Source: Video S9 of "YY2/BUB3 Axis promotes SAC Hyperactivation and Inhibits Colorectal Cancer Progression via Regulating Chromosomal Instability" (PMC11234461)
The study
The authors raise or lower the transcription factor YY2 and the spindle assembly checkpoint protein BUB3 in HCT116 cells, a near-diploid human colorectal cancer line, and film living cells to study mitosis, the checkpoint and chromosome segregation.

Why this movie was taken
It is one condition in a set of time-lapse movies. The cells overexpress YY2 and also carry an shRNA vector against BUB3; the other movies show control cells and single alterations. The methods say nuclei were stained with the DNA dye Hoechst 33342 and imaged on an inverted fluorescence microscope every 5 min at 37 °C. The signal is shown in green here; the paper does not explain this colour, so it is unsure whether it is only the DNA dye. Single panel. The printed clock runs from 00:00 to 01:10, most likely hours:minutes. Playback is one frame per 200 ms. No scale bar is seen in the two frames checked.

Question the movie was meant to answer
How does a cell with both alterations go through mitosis, and how long does it take?

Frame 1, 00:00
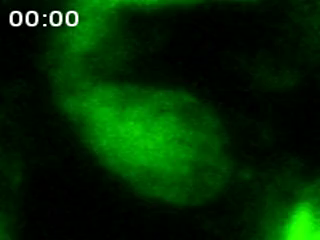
An HCT116 colorectal cancer cell is being followed toward division, when it must compact its chromosomes, attach each sister kinetochore to opposite spindle poles and separate them once. The spindle assembly checkpoint times that step. At unattached kinetochores, BUB3 docks on phosphorylated KNL1 and brings in BUB1 and BUBR1. The resulting mitotic checkpoint complex, which contains BUB3, restrains APC/C-CDC20, so securin and cyclin B persist and anaphase waits. Too little checkpoint activity lets cells leave early with misattached chromosomes, while too much holds them in mitosis, and either can cause missegregation. This cell overexpresses YY2 and carries shRNA against BUB3, so the experiment probably asks whether YY2 acts on mitotic timing through BUB3, and whether lowering BUB3 offsets the extra YY2.

At the start, the central cell has no resolvable condensed chromosomes or metaphase plate. It is elongated, tapering toward a neighbour, with signal spread through a broad body and only modestly stronger in the middle. That fits interphase or a very early stage before obvious condensation. The smooth, wide signal could be a large decondensed nucleus, but it might also include cytoplasmic fluorescence, so the nuclear boundary, and with it the exact stage, remains uncertain.

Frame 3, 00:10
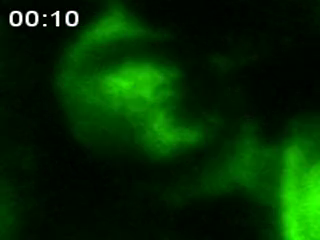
The cell has probably entered mitosis and reached prometaphase within these ten minutes. The broad, smooth signal has given way to a smaller, uneven mass, a thick clump joined to a bent arm, with only a dim haze beside it. If the signal is mainly DNA, the chromatin has compacted, which in other human cells is driven by cyclin B-CDK1 and condensin. The irregular outline, with no straight plate, suggests chromosomes that spindle microtubules are still capturing and moving, probably after the nuclear envelope has broken down, though the envelope itself is not labelled.

Unattached kinetochores would now be generating the checkpoint signal, so this is when the balance between extra YY2 and reduced BUB3 should start to matter. The arm could be unaligned chromosomes, but single chromosomes cannot be resolved. The mass also lies in a different position, so cell movement, rounding or a focus shift could explain part of the change, and the exact time of mitotic entry remains uncertain.

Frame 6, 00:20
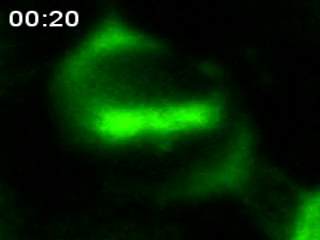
The chromosomes have gathered into a metaphase plate: the bent, uneven mass has become one straight, dense bar, seen edge-on. This supports the prometaphase reading, with the former arm probably made of chromosomes not yet aligned, although a tilted plate turning into view could explain part of the change.

In human cells, motors such as CENP-E and the kinetochore microtubules bring chromosomes to the equator, while Aurora B destabilises faulty attachments until sister kinetochores are pulled toward opposite poles. As attachments become stable, kinetochores lose their checkpoint proteins, so inhibition of APC/C-CDC20 is probably weakening here.

The plate is thicker at one end, and a faint bump projects from its middle. That could be a chromosome not fully aligned, or blur. The sisters have not visibly separated, so this cell has formed a plate before anaphase despite the BUB3 shRNA. That suggests it is not rushing out of mitosis unaligned, but attachment and residual BUB3 are not visible.

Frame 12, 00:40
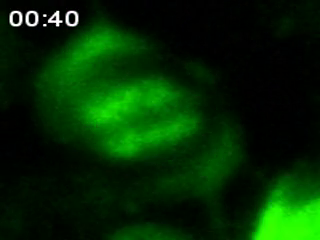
The cell has entered anaphase: its metaphase plate has split into two roughly parallel chromosome sets. At 00:30 the plate was still single, and somewhat narrower than at 00:20, so the sisters parted between 00:30 and 00:40. Known biology puts checkpoint silencing upstream: APC/C-CDC20 marks securin and cyclin B for destruction, and freed separase cuts cohesin. Kinetochore microtubules then shorten and draw the sisters poleward. The gap is only about a third of the plate's length, so the split was probably recent. Each set is dimmer than the plate, as expected if the DNA is being shared, although focus may contribute.

Before separating, the plate tilted by about 15 degrees between 00:20 and 00:30, while the cell's outline turned only a few degrees. The spindle therefore probably rotated inside the cell during metaphase, as cortical dynein can make it do in human cells (PMC6240335).

Haze persists along the whole gap, strongest toward one end. A control cell of the same study has similar haze at the same stage, so trailing arms or out-of-focus light explain it without a segregation error, though neither view excludes one.

If the cell entered mitosis between 00:00 and 00:10, it took roughly 20 to 40 minutes to reach anaphase. That argues against prolonged arrest, and is compatible with reduced BUB3 offsetting extra YY2, but one cell cannot show it.

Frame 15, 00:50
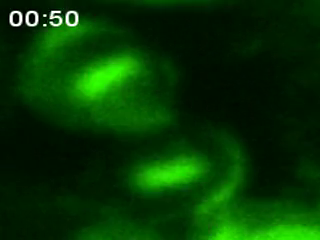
The cell has reached late anaphase or early telophase, and the daughters are probably being pinched apart. The two chromosome sets are now about three times farther apart than at 00:40, a distance close to the old plate's full length. Shortening kinetochore microtubules pull sisters poleward (anaphase A), while in human cells sliding midzone microtubules and cortical pulling push the poles apart (anaphase B). A gap this wide probably needed both.

Each set has drawn into a brighter bar about a quarter shorter than at 00:40, probably because its chromosomes are converging on a pole. Whether the chromatin itself is also tighter is uncertain: light microscopy placed peak compaction in late anaphase, but electron microscopy of human RPE1 cells found chromosome volume already rising then (PMC11346515), and focus may add to the brightness. The bars are no longer parallel, so the daughters may be turning independently.

Diffuse signal fills one daughter up to an edge facing its sister, with a dark gap beyond. This suggests furrow ingression, normally driven by RhoA and actomyosin, but no membrane is labelled. No bright strand or stray clump lies between the sets, which weakens the earlier suspicion of lagging chromatin, although a thin bridge or a single miscounted chromosome would escape notice.

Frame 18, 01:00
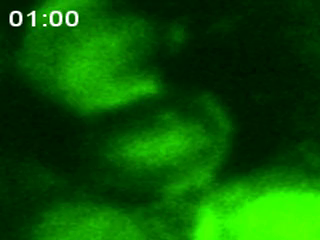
The daughters have probably entered telophase and are reforming nuclei. Ten minutes ago each held a compact chromosome bar. Now one daughter's bar has dissolved into a broad, even glow, while its sister's has widened and dimmed but is still elongated. With CDK1 activity gone, phosphatases such as PP2A-B55 normally allow chromatin to loosen and the nuclear envelope to reassemble. The uneven pace could be real, or one plate may have turned face-on. Focus probably adds blur, but the first daughter's edge toward its sister stays fairly crisp.

That edge now borders a continuous dark cleft between the sisters, which strengthens the case for furrow ingression, though a thin midbody link would be invisible. No chromatin bridge is evident. A faint spot outside the first daughter could be a bleb or debris, and is too weak to call a micronucleus.

If entry fell between 00:00 and 00:10, this cell reached telophase within about an hour, without prolonged arrest.

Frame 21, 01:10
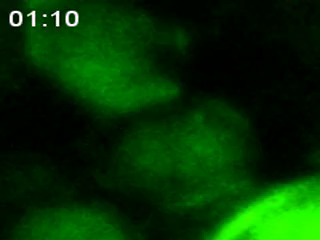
The second daughter has caught up with its sister: its elongated chromosome bar is gone, replaced by a dim, mottled glow spread through a broad, rounded body. This fits late telophase passing into early G1, with chromatin loosening inside a re-forming nucleus. It also suggests that the uneven pace at 01:00 was mostly a short lag or a difference in tilt. Both daughters and the background are dimmer, so focus, exposure or display scaling may exaggerate the loss of contrast. No nuclear edge is distinct, and the glow fills most of each cell, so some signal is probably cytoplasmic.

The dark cleft persists, supporting cytokinesis, but final abscission cannot be seen. The first daughter keeps its pointed tip beside the cleft at much the same length, so it shows no clear respreading yet. Its faint outlying spot, which a similar spot at the cell's margin preceded from 00:10 onward, now looks joined to it by haze, favouring a bleb or protrusion, while a tiny spot at its sister's edge is too weak to call a micronucleus.

This cell completed one bipolar division within about 70 minutes without evident arrest, but testing BUB3's role needs the comparison movies.

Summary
A dividing cell compacts its chromosomes, attaches sister kinetochores to opposite poles and separates them once the spindle assembly checkpoint, which needs BUB3, stops restraining APC/C-CDC20. This HCT116 cell, carrying extra YY2 and BUB3 shRNA, completed one bipolar division. It showed no resolvable chromosomes at 00:00, and an uneven condensed mass at 00:10 suggested prometaphase. By 00:20 its chromosomes formed a straight metaphase plate, which was still single, narrower and tilted at 00:30. By 00:40 the plate had split into two parallel sets, so anaphase began between 00:30 and 00:40. The sets were about three times farther apart at 00:50, with a probable furrow between them. At 01:00 one daughter's chromatin had already spread while its sister's remained elongated, and by 01:10 both had lost their compact bars and lay across a dark cleft. This fits telophase passing toward G1 with cytokinesis under way. Checkpoint proteins, microtubules, membrane and abscission were not visible, so the mechanism is inferred from other work.

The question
The movie answers this partly. This cell aligned its chromosomes, held the plate for at least ten minutes (00:20 to 00:30), and formed two daughters without an evident bridge. If entry fell between 00:00 and 00:10, anaphase came 20 to 40 minutes later and both daughters had largely decondensed within about 70 minutes. The hazy 00:00 frame could hide condensed chromosomes, which would make mitosis longer. Read the same way, the study's single example cells took about 35 to 45 minutes from entry to anaphase in the control, 75 to 85 with extra YY2, 60 to 80 with extra BUB3 and 10 to 30 with BUB3 knockdown alone. This cell therefore lacks the long delay of the YY2 example, compatible with lowered BUB3 offsetting extra YY2. One cell per condition, with images ten minutes apart here and no BUB3 or YY2 readout, cannot establish that, and blur could hide subtle missegregation. Many cells per condition are needed. BUB3 also supports kinetochore-microtubule attachment (PMC9147866), so its loss need not act through timing alone.

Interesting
First, the mitotic cell carries signal away from its chromosomes: arcs flank the plate and the separating sets, with darker zones between, and one arc stays with a daughter at 00:50 and 01:00. The BUB3-knockdown cell shows a similar glowing rim and dark zones with no neighbour touching it, so cytoplasmic signal, with something excluded from the spindle, is likelier than neighbouring cells. Confidence is moderate to high that this is not all chromatin. Confocal imaging with H2B, tubulin and membrane markers would test it.

Second, a faint spot lies at the cell's margin in every image from 00:10 to 01:10. If it is one object, it predates anaphase, arguing against a chromosome lost during segregation. A bleb or debris seems likelier than DNA, with low confidence. H2B and membrane markers, followed in three dimensions, would decide.

Third, the plate tilts about 15 degrees between 00:20 and 00:30 while the cell outline turns only a few degrees, so the spindle probably rotated within the cell during metaphase. Confidence is moderate, because one plane cannot show tilt in depth. Tracking labelled centrosomes against the cortex across all conditions would test it.

